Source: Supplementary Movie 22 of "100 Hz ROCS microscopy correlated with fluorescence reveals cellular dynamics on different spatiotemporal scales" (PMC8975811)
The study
The authors develop a label-free laser-scattering microscope with about 160 nm resolution and 10 ms integration per image, and use it to film fast motion in several kinds of living cell.

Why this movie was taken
It belongs to the part on how particles of about virus size behave at cells. Cultured mouse J774 macrophages were filmed after beads were added to the medium. The text cites this movie for 100 nm glass beads; a related experiment used 120 nm fluorescent polystyrene beads. There is one panel, in total-internal-reflection ROCS, so mainly the region near the coverslip is seen. The black-red-yellow-white colours are a false-colour scale of scattered light, not a fluorescent marker; the paper describes particles as bright against cell structures. The white box marks a region of interest (probably ROI 3, but it is unlabelled). Acquisition was 100 Hz; the printed clock runs from 0.00 to 7.95 s over 160 frames, about 0.05 s apart. Time since bead addition is not stated. Scale bar 5 µm.

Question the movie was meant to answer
How do individual small particles behave near and on the cells over several seconds?

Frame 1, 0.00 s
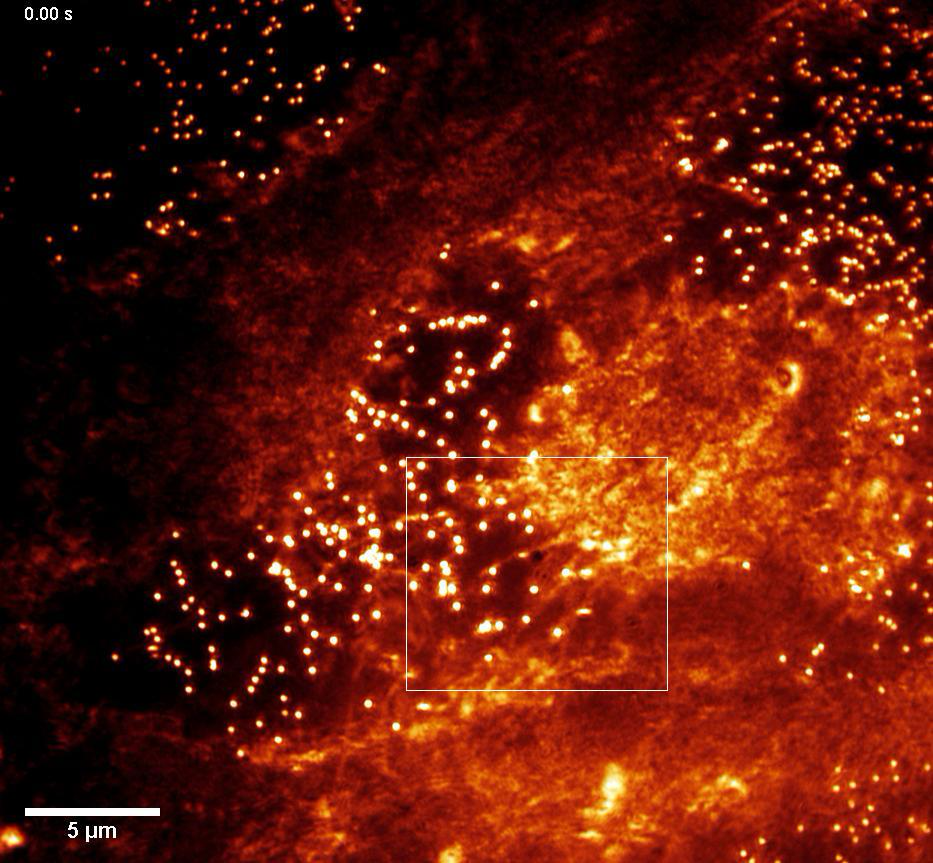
These J774 macrophages are spread on glass, with virus-sized 100 nm glass beads in the medium and near the cell surfaces. Macrophages sample their surroundings with an actin-driven, ruffling membrane. In alveolar macrophages the class A scavenger receptors SR-A and MARCO bind bare silica (PMC4099041), and in J774A.1 cells inhibitors point to clathrin-mediated and actin-dependent entry, by macropinocytosis or phagocytosis, even for 40 nm particles (PMC4222452). The movie asks what happens before and around uptake: does each bead diffuse, touch and leave, stay bound, or get carried by the cell?

At this moment many beads are already at the coverslip or the cells, each a compact bright spot. They crowd the dark, apparently cell-free areas and line the rim of a gap in the central cell layer, where beads probably catch on the membrane edge or in the narrow cleft beneath it. Few lie within the strongly scattering, textured central region, where the basal membrane and cortex probably sit close to the glass and leave beads little room. The boxed region spans this transition.

A free 100 nm bead in water should wander about 0.4 µm in one 10 ms exposure, so such sharp spots suggest that many beads are bound or hindered. One frame cannot show whether they are held by glass or cell, or are already inside.

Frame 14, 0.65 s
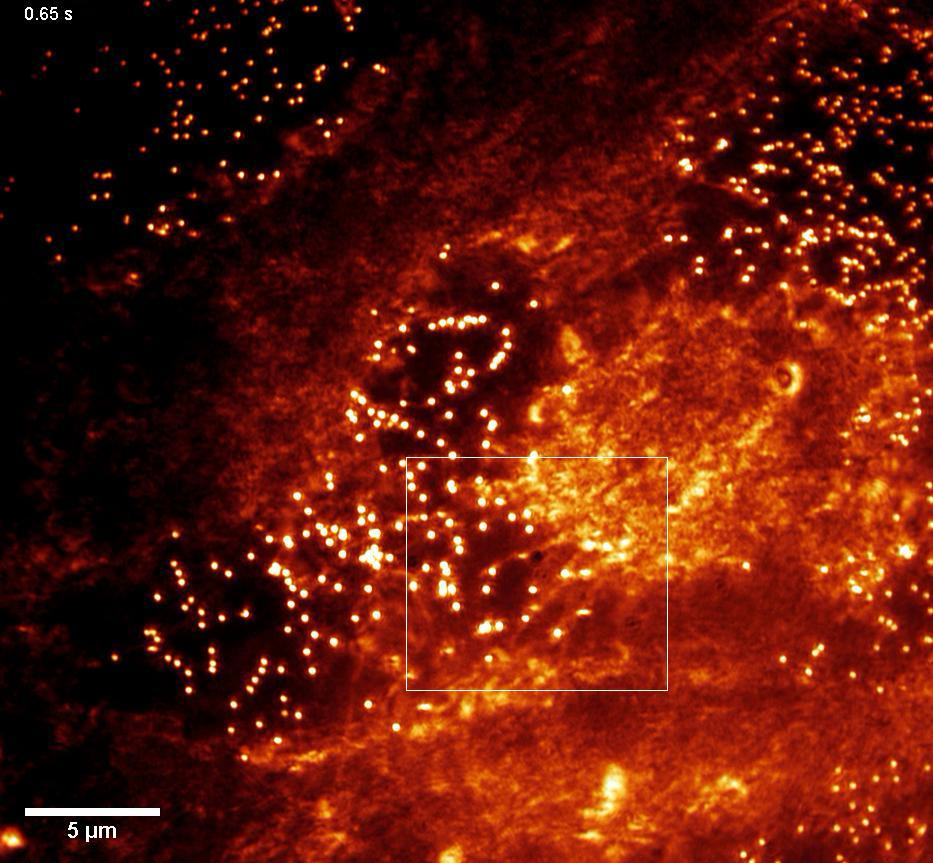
Most beads are held, not drifting: nearly all the recognisable ones, on bare areas, along the gap's rim and in the boxed region, keep their places to within a few hundredths of a micrometre over 0.65 s. A freely diffusing 100 nm bead should wander about 3 µm in that time. The companion movie of the boxed region stamps these same frames 0.01 s apart instead of 0.05 s, so real intervals may be five times shorter; even then a free bead should wander about 1.5 µm, so most beads are bound or tightly confined. The movie still cannot say whether glass, receptors or membrane holds them.

A mobile minority moves among them. In the boxed region, what is probably one bead wanders from a bound cluster at 0.05-0.15 s past other held beads at 0.20 and 0.35-0.45 s and across open surface at 0.50-0.60 s, ending about 2 µm away by 0.70 s without sticking. Above the central cell, a bead arrives next to a bound one at about 0.50 s and is still there at 0.65 s.

The cells' coarse outlines barely change, so the cells have not visibly pulled beads inward; the wandering is probably diffusive.

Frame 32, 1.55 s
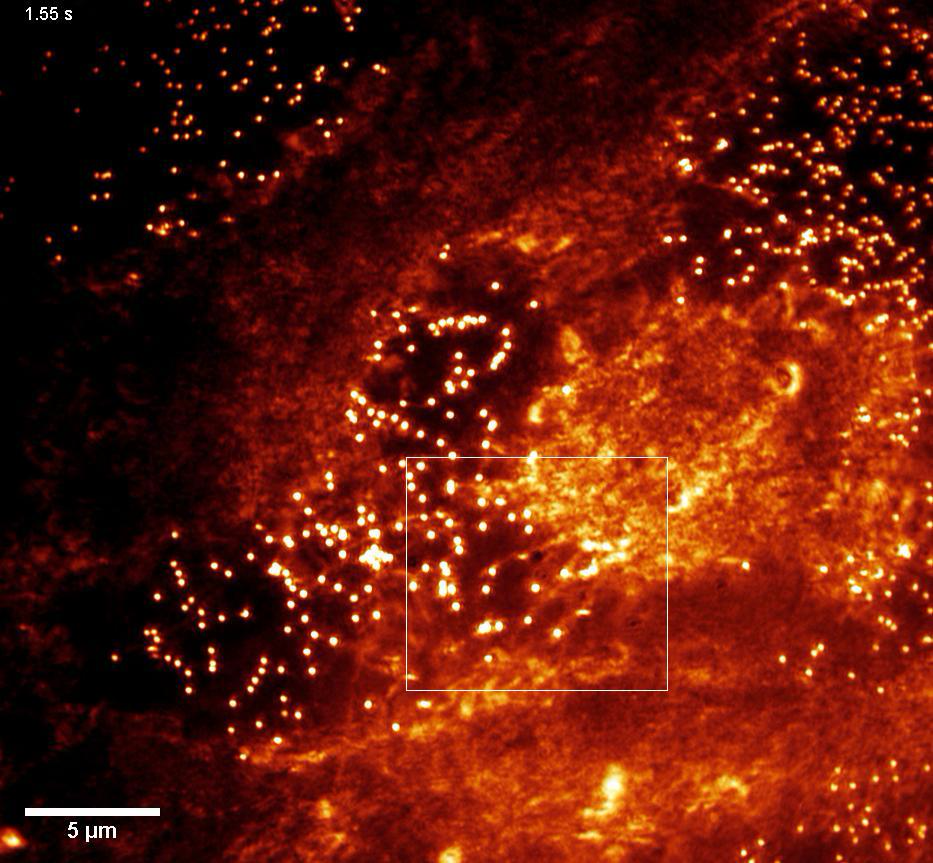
Surfaces keep capturing beads while others search. A bead settles above the central macrophage's upper margin at 0.85 s, and another joins held beads just left of the boxed region at 0.85-0.90 s; both are still in place at 1.55 s, long enough to count as holding rather than visits. Bound beads on bare glass and along the gap's rim hold their places. One in the boxed region ends about 0.1 µm from where it began, as a bead on a flexible membrane tether might.

Mobile beads meet held ones without joining them. What looks like one bead wanders through the gap from about 0.95 s, touches a held bead at 1.15-1.20 s and continues toward the upper rim by 1.40 s. In the boxed region another walks along the margin of the strongly scattering zone from about 1.25 to 1.55 s, so the added bright spots there come from a diffusing bead and need no change in the cell. On the upper part of the central macrophage, a bead touches down at 1.50 s and is still there at 1.55 s.

The macrophage's texture flickers locally but its outline holds, so neither coordinated transport nor uptake is visible.

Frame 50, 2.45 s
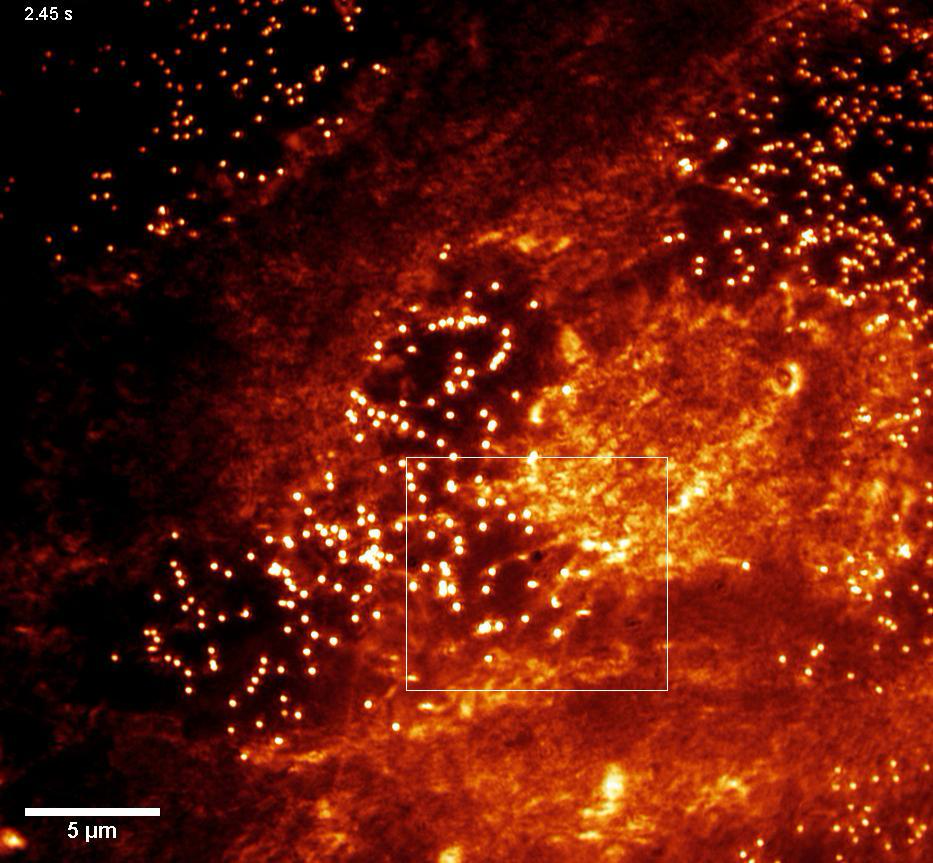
The macrophage edge lets beads wander beside it without fixing them, while dark areas keep capturing. Beside the bright curved membrane feature just right of the gap, one bead can be followed almost continuously from 1.90 to 2.45 s. It touches the feature's upper tip at about 2.00 s, then stays within roughly 1.3 µm of its starting point, moving a few tenths of a micrometre per frame. That is diffusion with little retention; how strongly the surface slows it depends on the uncertain clock.

Contact need not lead to capture: the bead that touched the upper part of the central macrophage at 1.50 s stays within about 0.1 µm until 1.70 s and is gone by 1.75 s, a real but brief hold. The bead walking along the textured margin leaves it by about 2.20 s and has probably wandered lower in the boxed region by 2.45 s.

Other beads do stick. New ones settle in the dark upper-left area at 1.95 and 2.15 s and remain at 2.45 s, and one appears just above the gap at 2.40 s, too recent to judge.

Most bound beads hold their places. One in the boxed region is now about 0.2 µm away, consistent with a loose tether, with no collective drift or visible uptake.

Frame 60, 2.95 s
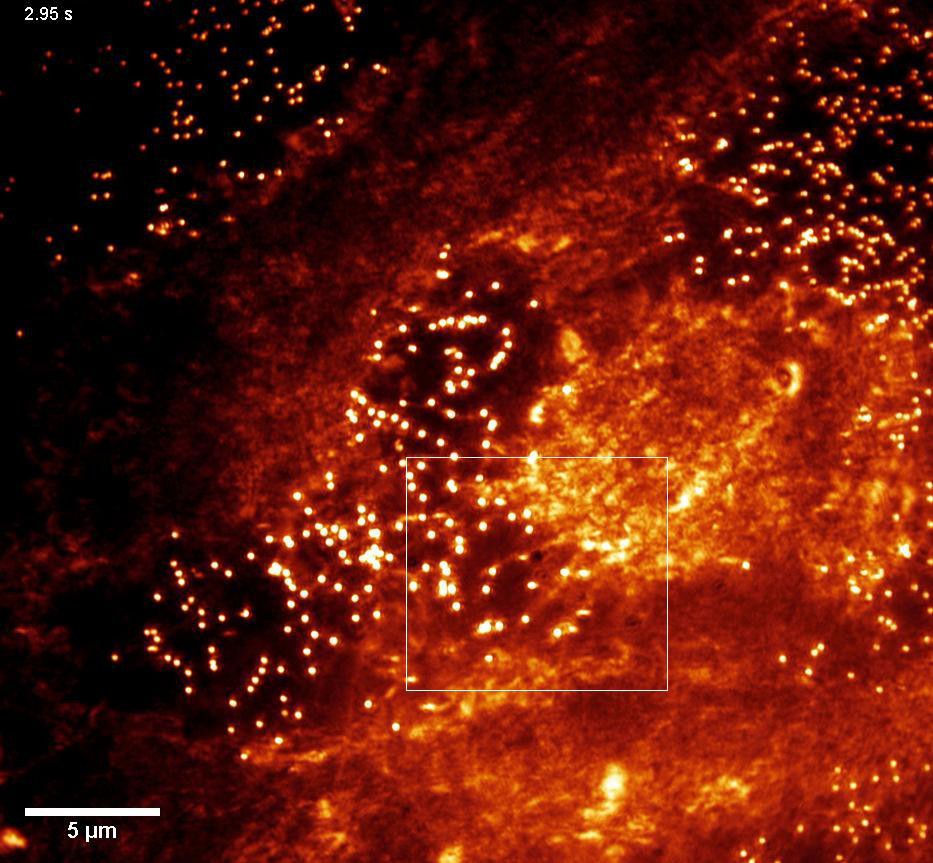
Capture and search continue side by side. The bead that appeared just above the gap at 2.40 s keeps the same spot throughout, so it has been captured beside the central macrophage, on glass, membrane edge or a cleft wall. In the dark area at the far left another bead lands at 2.60 s, then slips about 0.2 µm and dims sharply at about 2.85 s. It was probably caught loosely and shifted to a slightly different site or height above the glass; with so little cell scattering there, glass is the likelier support.

Contacts at the central cell stay shorter. The bead beside the curved membrane feature is last seen at 2.50 s. The one newly seen low in the boxed region has not left: it wanders on past held beads and is beside one at 2.95 s, mobile but still near the surface. Inside the gap, a visitor circles a held bead at 2.75, 2.80 and 2.90 s, with a smeared image at 2.80 s as if moving during the exposure. Others appear above the rim at 2.60 s and from 2.85 to 2.95 s, and inside the gap at 2.95 s.

Most bound beads and the cell outlines hold, with no visible uptake.

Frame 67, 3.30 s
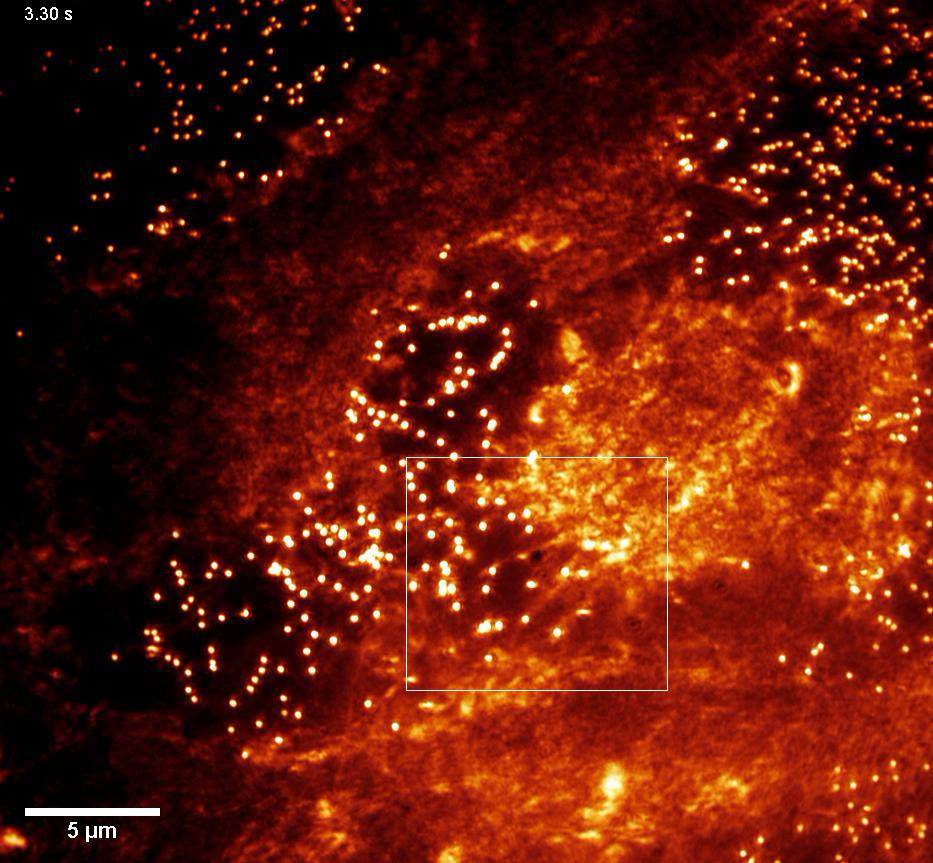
Two beads are caught in the dark area left of the boxed region, one at 3.00 s and one at about 3.05-3.10 s near its lower end, and both hold through 3.30 s. Each has a moving spot about 0.4-0.6 µm away one frame earlier, so beads probably diffuse along the surface and stick on contact. With little cell scattering there, glass is the likelier support.

The macrophage again detains a bead only briefly. One absent at 3.10 s sits against the curved membrane feature from 3.15 to 3.25 s, shifting less than 0.2 µm, and is gone from that spot at 3.30 s. Mobile beads elsewhere move about 0.3 µm per frame, so this one was slowed, by weak adhesion or a narrow cleft. A second visit here supports that idea, though it could be a different bead.

Most other visits are shorter. The extra beads above the rim and inside the gap at 2.95 s soon leave their spots. Along the central macrophage's lower margin, spots appear about 1 µm apart at 3.05 and 3.25 s, with a fainter one at 3.30 s, probably passing beads.

The far-left bead remains, still faint. Other bound beads and the cell outlines hold, with no visible uptake.

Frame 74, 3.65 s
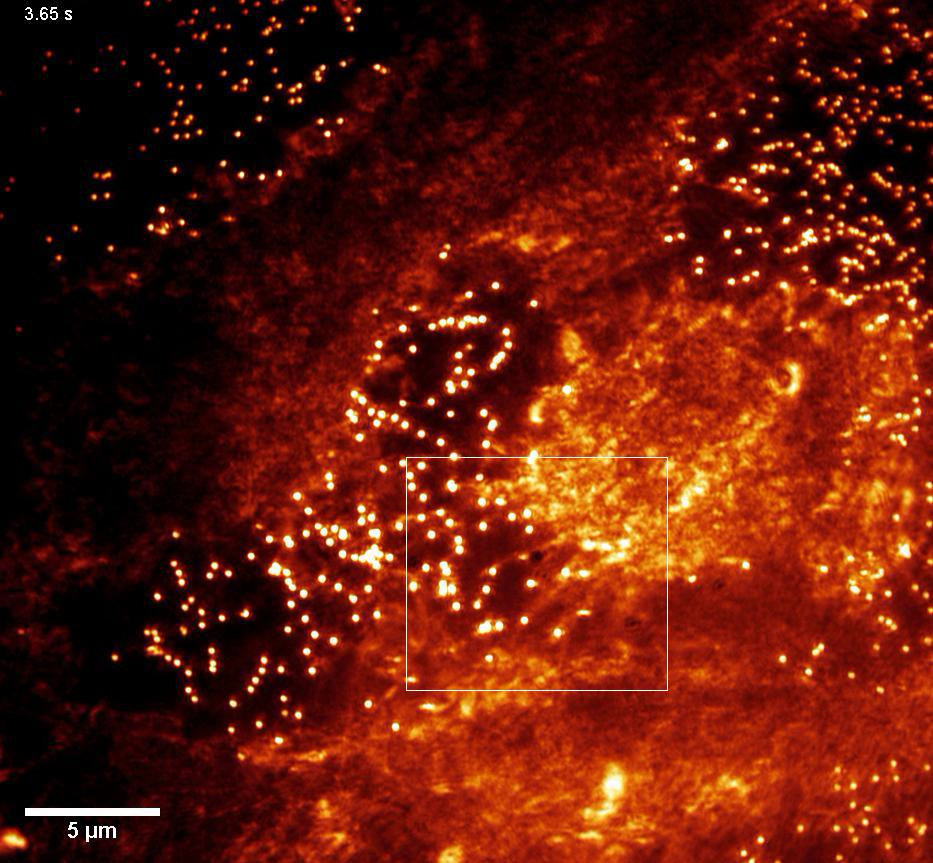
Some beads are now lingering at the macrophage's edge, diffusing close to it without becoming fixed. Along the central cell's lower margin, beads are present from 3.40 to 3.65 s. Two are visible together at 3.50 and 3.55 s, so at least two beads share this strip; the one that remains to 3.65 s shifts about 0.1-0.4 µm between views. Steps of this size match the mobile beads elsewhere, so firm slowing by adhesion is not established.

Near the curved membrane feature, a bead reappears at 3.35 s, about 0.8 µm from the contact site of 3.25 s, and stays within about 0.4 µm until 3.50 s before leaving. It is probably the same bead moving off after its contact, although the empty view at 3.30 s leaves replacement possible. This again fits brief detention near that feature.

The bead at the far left remains as a faint spot at its shifted position. It has not moved on, so it is still held, perhaps a little farther from the glass.

Extra beads have also appeared in the boxed region, too recently to call captures. Most held beads and the cell outlines persist, with no visible uptake.

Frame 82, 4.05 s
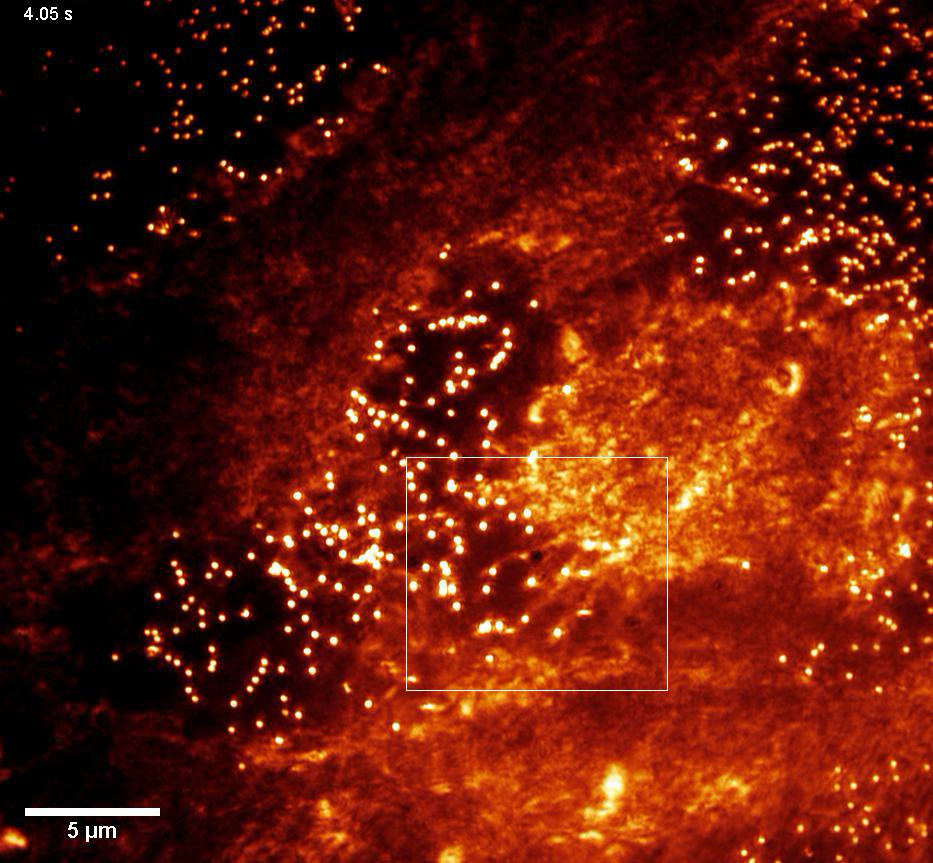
The macrophage's edge releases its lingering bead, while the gap briefly gains a firm hold on another. Beads remain along the central cell's lower margin until 3.95 s and are gone by 4.00 s, which fits weak adhesion or loose confinement better than durable receptor capture. At least two extra beads in the boxed region have also left their spots, so those contacts were visits too, though beads moving away from the glass would disappear in the same way.

Searching beads continue to reach the gap. Visitors appear at its upper rim at 3.70 s and just above it at 3.85 s, and neither stays. Inside the gap, a bead arrives at 3.95 s and keeps nearly the same place at 4.00 and 4.05 s, so it is hindered for now but too recent to call captured. An elongated spot left of the boxed region at 4.05 s is probably a bead moving during exposure.

In the dark upper-left area another bead becomes fixed between held neighbours at 3.85 s and stays, so lasting attachment continues away from the central cell. Nearly all long-held beads and the cells' outlines persist, with no visible uptake.

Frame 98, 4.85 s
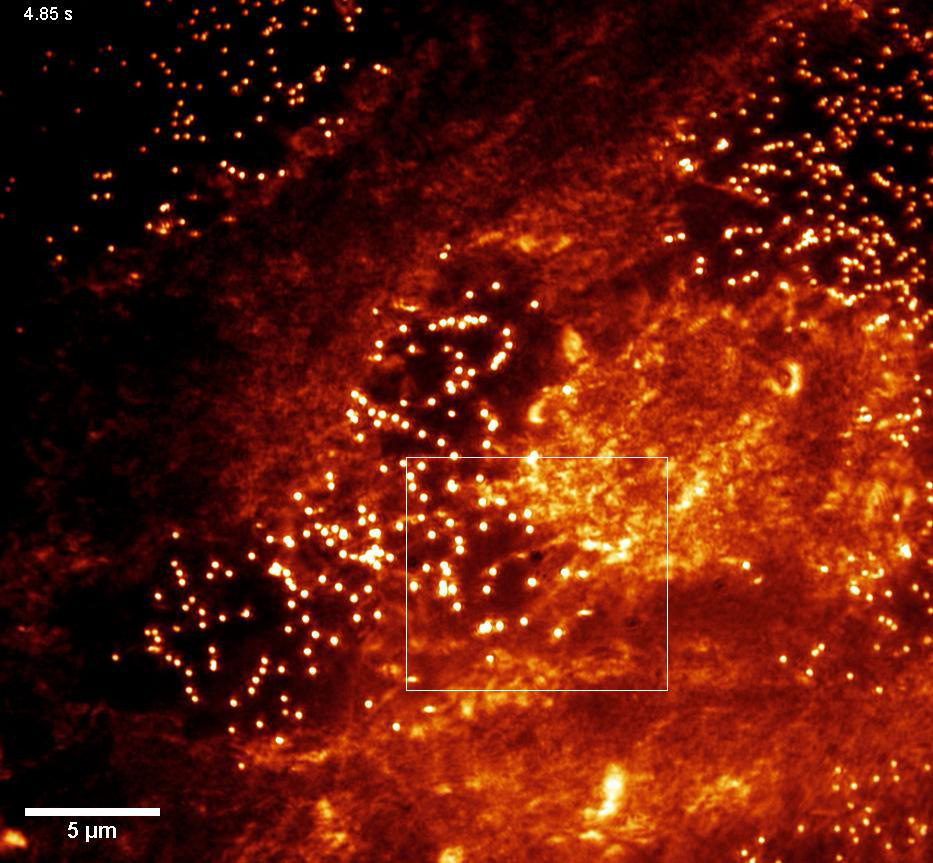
A bead inside the gap shows a reversible hold. It keeps its place to within about 0.1-0.2 µm from 4.05 s until 4.55 s, dims, and has left the site by 4.60 s; a bead then appears about 0.4 µm away at 4.65 s, beside a held neighbour at 4.70-4.75 s and on that neighbour's far side at 4.80 s. If this is one bead, it was trapped for about 0.6 s, let go and resumed its search. Its confinement was far tighter than that of the mobile beads, so a weak bond or a small pocket is likely. Another visitor appears near the held beads there at 4.20 s and does not stay.

Lasting attachment continues elsewhere: beads settle in the crowded upper-right area at 4.60 and 4.75 s and remain.

Just below the central cell's lower margin, extra faint spots appear at 4.20, 4.45 and 4.60 s. From 4.60 s a bead wanders close to the margin, about 0.7 µm from a long-held one at 4.85 s, without settling.

Nearly all the long-held beads, including the rows lining the gap, keep their places within a few hundredths of a micrometre. The cells' outlines also hold, so neither retrograde transport nor uptake is visible.

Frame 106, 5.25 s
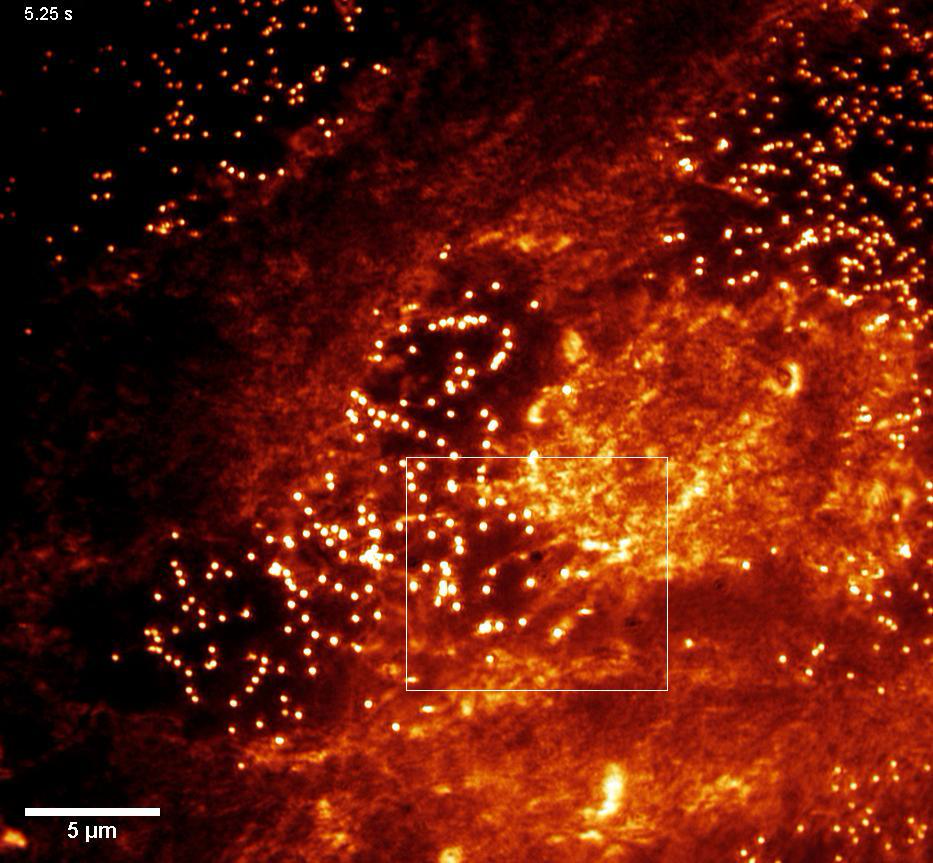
Two beads are now detained near the macrophage rather than merely passing. Over the smoother area below the central cell, just outside the boxed region, a bead appears at 4.90 s and stays within about 0.15 µm in every view to 5.25 s. In the boxed region, another sits beside a held cluster from 5.00 to 5.25 s, moving only about 0.2-0.3 µm. Mobile beads would have covered far more in as many frames, so both are held weakly or confined, though not yet for long.

Other beads keep diffusing. The visitor inside the gap at 4.85 s stays nearby through 4.95 s, then leaves. At the central cell's lower margin, the bead about 0.7 µm from its long-held neighbour is last seen near it at 4.95 s. Along the cell's upper margin a bead wanders more than 1 µm between 5.00 and 5.25 s without settling. In the dark upper-left area a bead appears beside held ones at 5.25 s, too recent to call bound.

Most other held beads, including those lining the gap, and the cell outlines keep their places. Surface transport and uptake remain undetectable on this timescale.

